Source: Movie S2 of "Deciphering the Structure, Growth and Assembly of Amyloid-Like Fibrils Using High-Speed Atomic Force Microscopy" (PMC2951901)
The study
The authors use HS-AFM in liquid to look at the structure and dynamics of filaments made by lithostathine, a protein found in deposits in Alzheimer's disease. Purified recombinant lithostathine (40 µg/ml, made in Chinese [hamster] ovary cells) is placed on mica in buffer (10 mM Tris, 100 mM NaCl, pH 8). Trypsin is added to the fluid cell to cut it to the S1 form, which makes thin filaments (protofibrils) and larger assemblies of them (fibrils, bundles). No cells are present.

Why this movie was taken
It is one of the real-time recordings of these assemblies, in a field containing a bundle of laterally associated protofibrils. Single panel, no fluorescent label: the dark-brown-to-yellow colour is surface height, taken here as brighter = higher. The height scale is adjusted automatically during scanning, so brightness may not be comparable between frames. Scan size 300 nm × 300 nm (128 × 128 pixels, about 2.3 nm per pixel); 1 image/s, playback accelerated five times; 15 frames. Time since trypsin addition is not given for this movie.

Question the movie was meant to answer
Do the filamentous structures change over time in length, position or height, and if so where in the field and how fast?

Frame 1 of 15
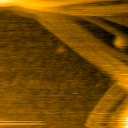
Lithostathine is assembling, or has already assembled, into amyloid-like filaments on mica. In earlier biochemical work, trypsin clips a short N-terminal peptide from the soluble protein, and the remaining S1 form is poorly soluble at this pH and resists further proteolysis. S1 subunits associate into protofibrils, which pack side by side into fibrils and bundles. With no cells or energy source present, any change must come from subunit addition or loss, filament association or splitting, or sliding on the mica, though the scanning tip could also push loosely held material.

Here assembly is already well advanced: a broad bundle, roughly 50 nm across, crosses the field diagonally and joins other raised assemblies at both ends, one of them meeting it at a steep angle. Its straight, sharp flank suggests stiff, tightly packed protofibrils, although individual ones are not resolved within it. On the opposite flank, a thinner strand diverges across lower-lying surface and leads to a rounded, higher knob. The knob could be a filament end, a fold or an attached aggregate. The large open area holds only a small faint particle and no clear filaments.

This strand and its knob are good places to watch for growth, shortening or lateral movement, but one frame cannot show whether either is changing.

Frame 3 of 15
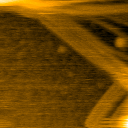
The bundle stays quiet over these two seconds, with no visible growth, shortening or disassembly. Both its flanks shift toward the knob by only about 2 nm across the bundle's axis, so it keeps its width of roughly 55 nm. The knob moves about 3 nm the same way, and the small particle by a similar amount, so most of this is probably slow drift of the sample under the tip rather than protofibrils sliding on the mica. A real slide this small could not be told from drift.

The steeply angled assembly and its junction also hold their places. Side-by-side protofibrils that keep their width and straight flank while being scanned every second are evidently bound firmly to each other, to the mica, or to the assemblies at both ends.

The thin strand does not measurably lengthen or shorten. It now appears to pass beside the knob, making an attached aggregate more likely than a filament end. The knob's lower brightness is not evidence of lost height, because the scale adjusts automatically.

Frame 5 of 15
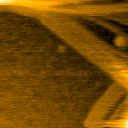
The bundle as a whole holds still over these two seconds, but its surface near the angled junction may be starting to change. Both flanks stay within a pixel or so (about 2 nm) of their earlier positions and the width is kept, so its protofibrils have neither visibly split away nor gained neighbours at the edges. By frame 5, however, the top of the bundle beside the junction looks higher and more streaked, over roughly the 45 nm nearest the field's edge. Streaks along scan lines suggest loosely held material lying on the bundle, perhaps a filament end arriving there, although unsteady tip tracking over this tall crossing could look similar.

The steeply angled assembly, the groove beside it and the junction keep their places, as does the knob beside the thin strand. I see no measurable growth or shortening elsewhere. This fits a mature, tightly packed assembly exchanging few subunits, but slow exchange would not show in two seconds, and ends hidden within junctions or outside the field cannot be judged.

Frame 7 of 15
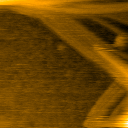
A raised strand is advancing along the bundle, away from the junction with the steeply angled assembly. By frame 5 only a streaky raised patch lies near that junction; by frame 6 a continuous ridge runs along the top of the bundle, and by frame 7 it is sharper and its front has moved further up. The front gains roughly 30 nm in the first second and 20-25 nm in the next, far more than flicker, and the ridge stands above the neighbouring bundle within the same image, so automatic scaling alone cannot explain it.

Probably a protofibril, or a thin group of them, is extending over the bundle. It lies on top, with lower bundle still visible on both sides, and runs parallel to the axis, so the underlying filaments are probably guiding it. Subunit addition at its front could do this, but so could a preformed filament sliding or zippering into place, possibly helped by the tip. The strand enters from outside the field, so its rear end cannot be seen and the two cannot be told apart here. The front breaks into streaks along scan lines, suggesting a loosely held, moving end, while the strand behind it looks settled. The bundle and knob otherwise stay nearly in place.

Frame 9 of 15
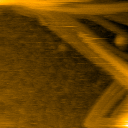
The raised strand keeps advancing along the bundle away from the angled junction, but unevenly: its front gains only about 10-15 nm in the first second, then 35-40 nm in the next. The strand behind it holds its line and stays higher than the bundle on either side, so newly occupied track is retained.

The underlying protofibrils probably act as a rail, with lateral contacts keeping the strand parallel. Guided extension of this kind is known elsewhere: rodlets of the fungal hydrophobin RolA elongate along one another, and faster when bundled, though at only about 14 nm per minute (PMC12912973). Tens of nanometres in a second would require many S1 additions at this low-micromolar protein concentration, so sliding or zippering of a preformed protofibril remains a strong alternative. The slow second followed by a fast one could be a front that sticks and releases, or one that pauses between bursts of growth. The front is still streaky, consistent with a mobile, weakly bound end.

The angled assembly now shows fine lengthwise lines, probably its side-by-side protofibrils more clearly resolved rather than newly formed. The bundle's straight flank and the knob barely move.

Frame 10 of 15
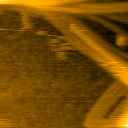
The bundle's straight flank probably loses a thin group of protofibrils in this second, while the raised strand continues along its top. The flank retreats about 12-13 nm near the upper assembly and only about 4-6 nm further down, but the strand holds its line and the knob-facing flank and knob barely move, so the bundle narrows rather than sliding as a whole. At the same time, a short stub projects from the assembly near the bundle's upper end, followed by broken patches beside the bundle in formerly open surface.

Together these patches may be one loosely attached filament peeling away, moving as successive scan lines cross it. Filament arrival from solution, or tip-assisted peeling, remains possible. The small particle's site is now crossed by this streaky material, so I cannot tell whether the particle is still there.

The strand's front advances another 25-30 nm. Nearer the junction, a lower ridge also shows between the strand and the straight flank, set off by a faint groove. It could be the bundle's own protofibrils standing out, or more loosely held material. Whether the strand's advance loosened the opposite flank is a guess, but lateral contacts there now appear breakable.

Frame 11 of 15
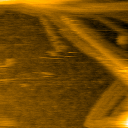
A distinct side filament now runs from the bundle's upper end into formerly open surface, about 90 nm long and roughly 13 nm wide, with a streaky, probably mobile free end. The stub and broken patches of frame 10 are gone. Since the lower patches lay almost on its present line, they were probably parts of this filament caught while it moved.

The simplest reading is that this is the group of protofibrils the bundle lost: its width matches the 12-13 nm missing from the upper flank, it appeared as that flank retreated, and it is still joined at the same end. A whole filament changing place within a second has moved, not grown subunit by subunit. If the frame 10 stub was its base, though, that base has since shifted roughly 40 nm toward the bundle, so a filament that arrived from elsewhere and is starting to dock is not excluded, nor is sweeping by the tip.

The bundle stays narrow, now along its lower flank too, while the raised strand advances another 25-30 nm, nearly reaching the upper assembly. Small patches and streaks also appear on the open surface, probably loose particles or fragments whose origin is unclear.

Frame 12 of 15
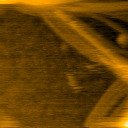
The side filament has probably docked laterally onto the bundle. Its splayed length and the gap behind it are gone, while the bundle's straight flank has moved out by roughly 10 nm in its upper part and about 5 nm in the middle, with a slightly raised rim near the upper end. The raised strand and knob hold their places, so the bundle widened rather than slid. Lateral contacts between protofibrils, starting from the joined upper end, could zip the filament in within a second. The flank returns to nearly where it lay before narrowing, which favours the same group rejoining over a new filament filling its place; tip pushing remains possible.

Streaks beside the lower flank, which is still recessed, may mark a still-loose end. A separate piece, about 40 nm long, now lies on the open surface; whether it broke off this filament or arrived independently is unclear. The small particle is visible again at its old site, so the moving filament had only hidden it. Earlier loose patches have vanished, consistent with weak binding to mica.

The raised strand advances about 20 nm more and now meets the upper assembly, spanning the bundle's visible length.

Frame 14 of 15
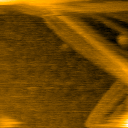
The docked filament probably finishes zipping onto the bundle, progressing from the upper assembly toward the angled junction. In frame 12 its lower end was only streaks beside a recessed flank. One second later the flank has filled out there with a slightly ragged edge, and by frame 14 the edge is smooth and continuous, about 4-6 nm further out and close to its line before the filament splayed. The upper flank barely moves, so the bundle is not shifting as a whole. This supports my reading of those streaks as a loose end, which further lateral contacts would immobilize, although tip pushing could have helped seat it.

The separate piece on the open surface vanishes within the first second. It may have desorbed, been swept away or joined the bundle; its capture was not seen.

The raised strand no longer has a streaky front and runs smoothly into the upper assembly, keeping its line to within a few nanometres. It has probably settled, while any end hidden in that assembly cannot be followed. The knob and angled assembly stay put.

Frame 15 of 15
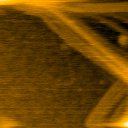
The bundle is nearly settled, and the only change is on its top near the angled junction. Over this second a streaky ridge stands out there between the settled strand and the straight flank, with a faint groove between ridge and strand. A similar ridge showed on the same line in frames 10 to 13 and faded in frame 14, and it reaches no further along the bundle now. It has no advancing front like the first strand's, so it is more likely to be the bundle's own protofibrils, or a loosely held filament already lying there, showing more or less clearly from scan to scan than a second strand setting out. With no following frame, a slow start of a second strand cannot be excluded.

The lower straight flank moves by only 1-3 nm, within flicker, so the docked filament has not visibly detached. The first strand, upper flank, knob and angled assembly hold their places.

Across the movie, then, the larger assemblies persist while individual filaments extend along them and come and go at their edges within seconds. The side filament must have moved as a preformed piece. The raised strand could have grown or slid, since its rear end never entered the field.

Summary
Trypsin-cut lithostathine (S1) forms protofibrils that pack laterally into bundles. Here these persist, while individual filaments extend along them or come and go at their edges. Taking frame 1 as 0 s, the bundle was quiet until about 4 s. A raised strand then advanced along its top from beside the angled junction, covering about 180 nm and reaching the upper assembly by 11 s. From 9 to 11 s the opposite flank narrowed, a side filament splayed out beside it, and the flank widened again, probably as that filament docked. By 13 s the edge was smooth. A fainter second ridge near the junction, visible on and off from 9 s, never advanced.

The side filament moved as a preformed piece. Whether the raised strand grew by subunit addition or slid in preformed is not settled, and tip force may have helped in both events.

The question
The movie answers partly: yes, filaments change in visible extent, position and relative height within seconds. Frames 5-12 show the strand lengthening along the bundle at about 10-40 nm/s, averaging near 27 nm/s, and standing above its neighbours within single images. Frames 10-14 show the straight flank losing and regaining about 5-13 nm, most near the upper assembly, as a side filament roughly 90 nm long and 13 nm wide appears and probably docks. The angled assembly and knob change little; the knob, small particle and upper assembly creep the same way by roughly 6-12 nm over the movie, which is probably drift. Absolute heights cannot be compared because the scale adjusts automatically. Visible lengthening is not proof of polymerization, since the strand enters from outside the field and its rear end is never seen.

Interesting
1. The strand follows the bundle's axis throughout its advance, so the bundle may act as a rail. I am fairly confident of the guidance, much less of the mechanism. The speed is over 100 times that of hydrophobin rodlets elongating along one another (about 14 nm/min; PMC12912973), which favours sliding. Against that, in the companion Movie S1 a free filament end of this same protein crosses open mica at about 22-24 nm per frame, and its caption calls that growth; its frame interval is not stated there. In that movie a preformed fibril landing on another covers the whole visible length between two frames, unlike the steady front here. Wider fields would reveal the rear end; labelled S1 subunits would distinguish growth from sliding.

2. The flank narrows and then regains nearly its former line, and the side filament is as wide as the part lost and stays joined at its upper end. This suggests reversible lateral contacts, with the same group unzipping and rejoining. I am confident of the width changes and moderately so that the same filament returned. Varying salt or pH should change exchange rates if these contacts control it; varying tip force and scan direction would test for pushing.

3. Loose pieces vanish from open mica within about a second, while the strand stays on the bundle. Filaments may bind each other more strongly than mica. This is tentative, as the tip may sweep pieces away, which the caption of companion Movie S3 reports for a single protofibril; the small particle, by contrast, kept its place on mica through the filament's movement. Lower force and different surface chemistry would test it.

